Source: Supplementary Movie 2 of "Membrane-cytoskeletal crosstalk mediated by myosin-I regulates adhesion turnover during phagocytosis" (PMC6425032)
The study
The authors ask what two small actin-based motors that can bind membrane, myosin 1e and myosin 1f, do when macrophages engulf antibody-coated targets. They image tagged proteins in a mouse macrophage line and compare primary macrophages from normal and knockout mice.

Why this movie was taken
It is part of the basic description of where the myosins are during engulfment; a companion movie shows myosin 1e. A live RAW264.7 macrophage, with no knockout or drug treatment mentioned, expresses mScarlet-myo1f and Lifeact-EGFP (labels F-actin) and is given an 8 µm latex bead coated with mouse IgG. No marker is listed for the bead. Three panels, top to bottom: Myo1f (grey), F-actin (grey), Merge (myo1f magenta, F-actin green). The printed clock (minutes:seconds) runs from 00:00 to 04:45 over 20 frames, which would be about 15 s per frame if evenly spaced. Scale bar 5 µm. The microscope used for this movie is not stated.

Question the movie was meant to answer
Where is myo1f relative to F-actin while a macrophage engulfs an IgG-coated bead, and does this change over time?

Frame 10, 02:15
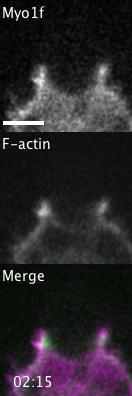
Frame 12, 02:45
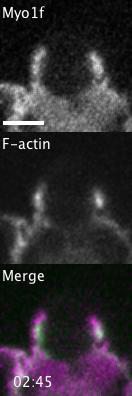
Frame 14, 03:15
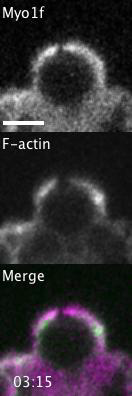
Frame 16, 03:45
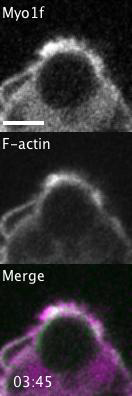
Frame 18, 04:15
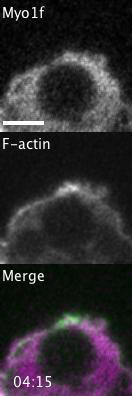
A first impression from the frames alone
F-actin rises abruptly as the arms meet. Frames: at 03:15 F-actin only tapers thinly into the middle arm's tip. One frame later (about 15 s) the mouth is bridged by a bright continuous F-actin roof, while myo1f at that site changes little. Inference: tip contact or fusion may trigger a local assembly burst, or a myo1f-rich, actin-poor front may mature into dense actin once it stops advancing. Two overlapping arms would only roughly double the signal, and would also raise myo1f.

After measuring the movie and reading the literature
Dense actin fills in as the cup closes
In one filmed macrophage, when the two arms meet over an antibody-coated bead, the myosin-rich, actin-poor rim fills with dense actin within about 15 seconds; whether contact triggers it is untested, and a bright actin cap after closure has already been described.

What cannot be decided comes first. The film has one plane every 15 s and no marker of contact, sealing or actin nucleation, so the proposed trigger is untested.

The event itself is real, in one closure. Between 03:15 and 03:30, F-actin over the top of the bead rises 3.4-fold (599 to 2059) and myo1f 1.2-fold (1611 to 1946); their ratio goes from 0.37 to 1.06. Background is steady, but both channels clip in frame 15.

The simplest reading is that a dense actin belt, trailing the myo1f-rich rim by 12-27 degrees and already advancing 18-33 degrees per frame, catches up and thickens once the rim has run out of bead. The shoulders already had the roof's later ratio, and the left arm dims as the roof brightens. Three results go against movement alone. The roof exceeds the brightest arm one frame earlier; modest sliding predicts too little F-actin; and over the whole upper arc the actin:myosin ratio, 0.58-0.64 before, steps to 0.82 at frame 15 because F-actin rises while myo1f does not. Some local assembly, or F-actin entering from another plane, is therefore needed. The dark disc grows slightly at this time, so the second is not excluded.

Repetition is poor. With myosin measured, 1 of 4 closures shows an abrupt rise with nearly flat myosin. In Movie 1 (myo1e), one bead is thinly bridged while the gap's ratio climbs from 0.40 to 1.01 over about 2 min, with one fast step shared by myo1e; one stays thinly bridged without a dense roof; in one, both signals rise together. Those beads were hand-centred or poorly fitted at first, and bridging in a section is not sealing, so they are weak counter-cases. Movie 11, F-actin only, shows bright actin building gradually to a peak at frames 23-24 as plumes merge. The myo1e montage in Fig. 1d looks like the main movie, by eye.

The source paper prints this event in Supplementary Fig. 1d and a sister event in Fig. 1d, using the preceding frame to show myosin leading; I found no comment on the actin rise. The nearest paper, a 2026 preprint in the same cell line, reports F-actin reorganising into a bright cap over the bead after enclosure; a 2021 study reports brief actin accumulation after internalisation. Left as new is only the timing of a myosin-to-actin switch, in one event. Observation confirmed; cause undecided; kind of event already known.

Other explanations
1. Contact- or fusion-triggered assembly burst (about 25%). For: one-frame rise with arc-wide F/M step; Fig. 1d fills in one frame by eye; fast step at frames 25-26 in Movie 1, although myo1e rises with it. Against: abrupt with flat myosin in only 1 of 4 measured closures; one Movie 1 bead stays bridged at F 390-449 over frames 20-24 without a roof; no contact marker, and in-section bridging is not sealing, so these counter-cases are weak.
2. Out-of-plane F-actin entering the section (about 20%). For: dark-disc radius 24.8, 25.9, 27.5, 27.8 px over frames 13-16, below about 33 px expected at the equator; a single plane; arc-wide F-actin rise without myo1f could be rim F-actin from below or above. Against: myo1f changes little; radius depends on the edge threshold. The test needed, a z-stack, does not exist for this movie.
3. Overlap of two arms (about 5% alone). For: a 30-degree slide predicts F 2012. Against: it predicts myo1f 3500 against 1946, weakened by clipping.
4. Gain, bleaching or repeated-frame artefact: unlikely as main cause.

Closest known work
PMC13142426 (opened, keyword passages; 2026 preprint from the Krendel and Vorselen groups): nearest. RAW macrophages, antibody-mediated uptake of deformable beads, lattice light sheet; the actin ring persists through enclosure, then F-actin reorganises into a bright cap over the bead, compared with the burst after closure in complement-receptor uptake. Same: cell line, receptor class, place and moment. Left over here: the timing of the myosin-I to F-actin ratio, in one event.
PMC8585483 (opened, keyword passages): actin teeth and ring at the rim, brief F-actin accumulation after internalisation. Differs: no timed myosin-I lead in the passages read.
PMC6858589 (tried, unavailable): complement burst, known only as cited.
PMC6425032 (source): pictures the event without discussing it.

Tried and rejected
First bead fit hit its search boundary in frames 11-12; refitted. First Movie 1 track used wrong panel coordinates and returned zeros; redone, where early fits (frames 17-19) sit at the radius limit. Lower-bead centres in a check were set by hand, so rough. F-actin lies 1-3 px nearer the bead than myo1f at top and left but not right: possible channel shift, not used. Movie 11 is an inverted, clipped projection: trend only. My earlier statement that nothing special happens to arc-wide signal at contact is withdrawn: F-actin growth is not unusual, but the F/M ratio steps up. Front speed corrected to 18-33 degrees per frame, lag to 12-27. Fig. 1d not measured.

